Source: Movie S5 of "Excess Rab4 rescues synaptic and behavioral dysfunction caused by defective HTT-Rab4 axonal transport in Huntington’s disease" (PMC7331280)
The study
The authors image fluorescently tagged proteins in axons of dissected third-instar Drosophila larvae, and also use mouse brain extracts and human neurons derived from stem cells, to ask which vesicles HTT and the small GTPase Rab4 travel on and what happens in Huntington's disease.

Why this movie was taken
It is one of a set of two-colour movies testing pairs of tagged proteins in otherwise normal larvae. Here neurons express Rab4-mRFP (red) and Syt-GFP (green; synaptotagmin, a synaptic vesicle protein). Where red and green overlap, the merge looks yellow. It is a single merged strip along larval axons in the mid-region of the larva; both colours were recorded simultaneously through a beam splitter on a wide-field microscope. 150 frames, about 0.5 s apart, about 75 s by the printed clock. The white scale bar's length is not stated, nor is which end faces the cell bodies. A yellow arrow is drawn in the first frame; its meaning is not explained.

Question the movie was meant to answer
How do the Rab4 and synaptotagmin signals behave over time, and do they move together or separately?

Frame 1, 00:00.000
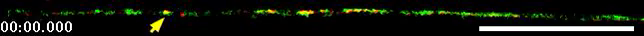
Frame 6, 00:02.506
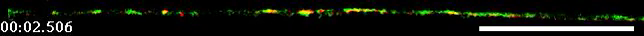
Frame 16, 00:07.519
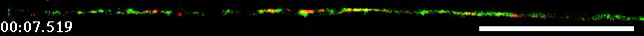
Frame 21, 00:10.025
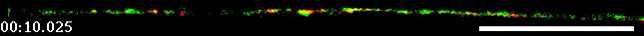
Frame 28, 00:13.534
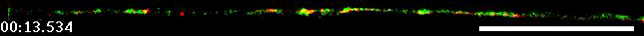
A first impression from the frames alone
Rab4-poor synaptotagmin runners seem to go one way only, while Rab4-bearing carriers go both ways. Seen: every clear Rab4-poor synaptotagmin run moves in the same sense along the nerve. These are the spot crossing the sparse stretch at about 8-11.5 s, the one leading after 17 s, the overtaker near 36 s, the one reaching the patch by 47-48 s, the one passing the arrowed carrier from 57 s, and the compact spot leaving the middle clusters at about 60-62 s. Mixed carriers go both ways: the arrowed carrier, the one reversing at 26 s, and the one returning at 41-48 s. Established: synaptic vesicle precursors have a net anterograde flow driven by kinesin-3. Inference: the shared direction is probably anterograde, which would supply the missing orientation. Rab4 on a synaptotagmin carrier would then mark a bidirectional, endosome-like class, so 'together or separately' would depend on direction. The sample is small, and dim opposite runs could be missed among crowded cargo.

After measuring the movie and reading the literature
Synaptotagmin-rich carriers mostly run toward the synapse
In one fly nerve, all seven of the clearest runs with much synaptotagmin and little Rab4 went toward the probable synapse end, but so did nine of twelve runs carrying more Rab4, so the movie does not show that Rab4 marks a separate two-way class.

The claimed contrast is not established. It needs many oriented Rab4/synaptotagmin movies scored blind; the paper offers one, and in it the two classes do not differ significantly.

Axons ship synaptic vesicle material outward and return endosomes. The first reader proposed that synaptotagmin carriers poor in Rab4 go one way, while those with Rab4 go both ways.

What is seen: kymographs show long rightward green streaks, including most of the named runners. Three clear leftward particles carry both colours: the arrowed carrier, one from x 632 to 495 in frames 6-76, and one from x 478 to 410 in frames 86-121. With tracks linked blind to colour, the clearest Rab4-poor runs were 7 of 7 rightward and Rab4-bearing ones 9 of 12 (p=0.26); in a wider set 23 of 27 and 19 of 28 (p=0.20). Joined into particles, 0 of 8 Rab4-poor and 4 of 13 mixed ever ran left (p=0.13). Against scrambled data, Rab4-poor leftward runs were no more than noise (4 against 2.4, maximum 4), while mixed leftward runs exceeded it (9 against 4.8, maximum 7).

What goes against a class difference: red fraction was equal in leftward and rightward clear runs (0.46 and 0.44, p=0.96); the reddest detections also went right, 26 to 6; only 2 of 32 cuts passed p<0.05, and one bleach-corrected cut reversed the contrast. Green fades fourfold and colour is subsampled, so 'Rab4-poor' is soft; the runner passing the arrowed carrier has raised red too.

The tracker has no preferred side: mirroring swapped counts exactly. It recovered 41 of 69 injected leftward green runs, so an equal two-way flow of Rab4-poor carriers is unlikely.

Orientation: Figure 2b prints the left part of this movie, unmirrored. If the header above panel a covers it, rightward is anterograde; that is an inference. Motors and organelle identity are untested.

Other movies: none pairs these labels. Rab3 beside Rab4 leans the same way (15/5 vs 19/18, p=0.10); nSyb, Rab11 and HTT movies show no split, and the HTT/Syt movie has a long leftward synaptotagmin track.

The paper gives association and bidirectional Rab4, not direction by class. The nearest known result is anterograde bias of vesicle precursors; synaptotagmin moves both ways in cultured fly neurons, and Rab4 both ways in larval axons.

Conclusion: familiar anterograde bias; Rab4 as a mark of reversing carriers remains a suggestion.

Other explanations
1. True class difference (Rab4-poor anterograde only, Rab4+Syt two-way), about 25%. For: 7 of 7 vs 9 of 12 right; 0 of 8 vs 4 of 13 particles with a leftward run; poor-left at noise, mixed-left above noise; line detections 53/2 below red fraction 0.25 vs 34/25 at 0.25-0.55, repeated along tracks. Against: p 0.08-0.47 by particle; reversed by one bleach-corrected cut; reddest detections right-biased 26/6; equal red fraction by direction; S7 leftward Syt track.
2. Selection (dim leftward green missed, bright mixed carriers followed longer), about 8% as main cause. For: only 59% of injected runs recovered. Against: mirror control symmetric; even at 36 of 69 recovered and classed, a leftward flow equal to the 23 would give about 12, and 4 weak ones were seen.
3. Colour artefact (bleaching, subsampling, bleed-through), about 2% as the cause: blurs the classes, and class counts do depend on bleach correction, but it cannot create a direction.
4. Drift: rejected, stationary clusters stay vertical.

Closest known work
Nearest: PMC10959120 (opened, passages): in human iNeurons synaptophysin-marked vesicle precursors are more numerous, faster and more processive anterogradely. Same: anterograde bias. Differs: species, marker, no Rab4. Left as new: only the unproven split by Rab4 among Syt carriers.
PMC10365837 (opened, passages): VAMP2 carriers move both ways in mouse axons; KIF1A silencing lowers net anterograde flux. No Rab4.
PMC4039462 (opened, passages): tagged cargo including synaptotagmin 'robust bi-directional' in cultured fly larval neurons; against one-way Syt transport in general; no Rab4 split, and Syt not measured in larval nerve.
PMC13070254 (opened, passages): Rab4-mRFP in larval cholinergic axons, anterograde and retrograde fractions equal at 90 h. No Syt in the passages read.
PMC9152131 (opened, passages): Hrs early endosomes mix anterograde, retrograde and bidirectional motion. No Rab4 comparison.
PMC5132087, PMC10527734: search openings only.

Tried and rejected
Drift (clusters vertical). Tracker side bias (mirror control). 32 colour/length/score cuts: 2 nominal p<0.05, one bleach-corrected cut reverses the contrast. Detection counts 53/2 of a check set aside because they repeat along tracks. Raw-path z test too weak. Automatic particle joining over-joins crossings, so its counts are approximate. Other movies as replication: none pairs Syt with Rab4.

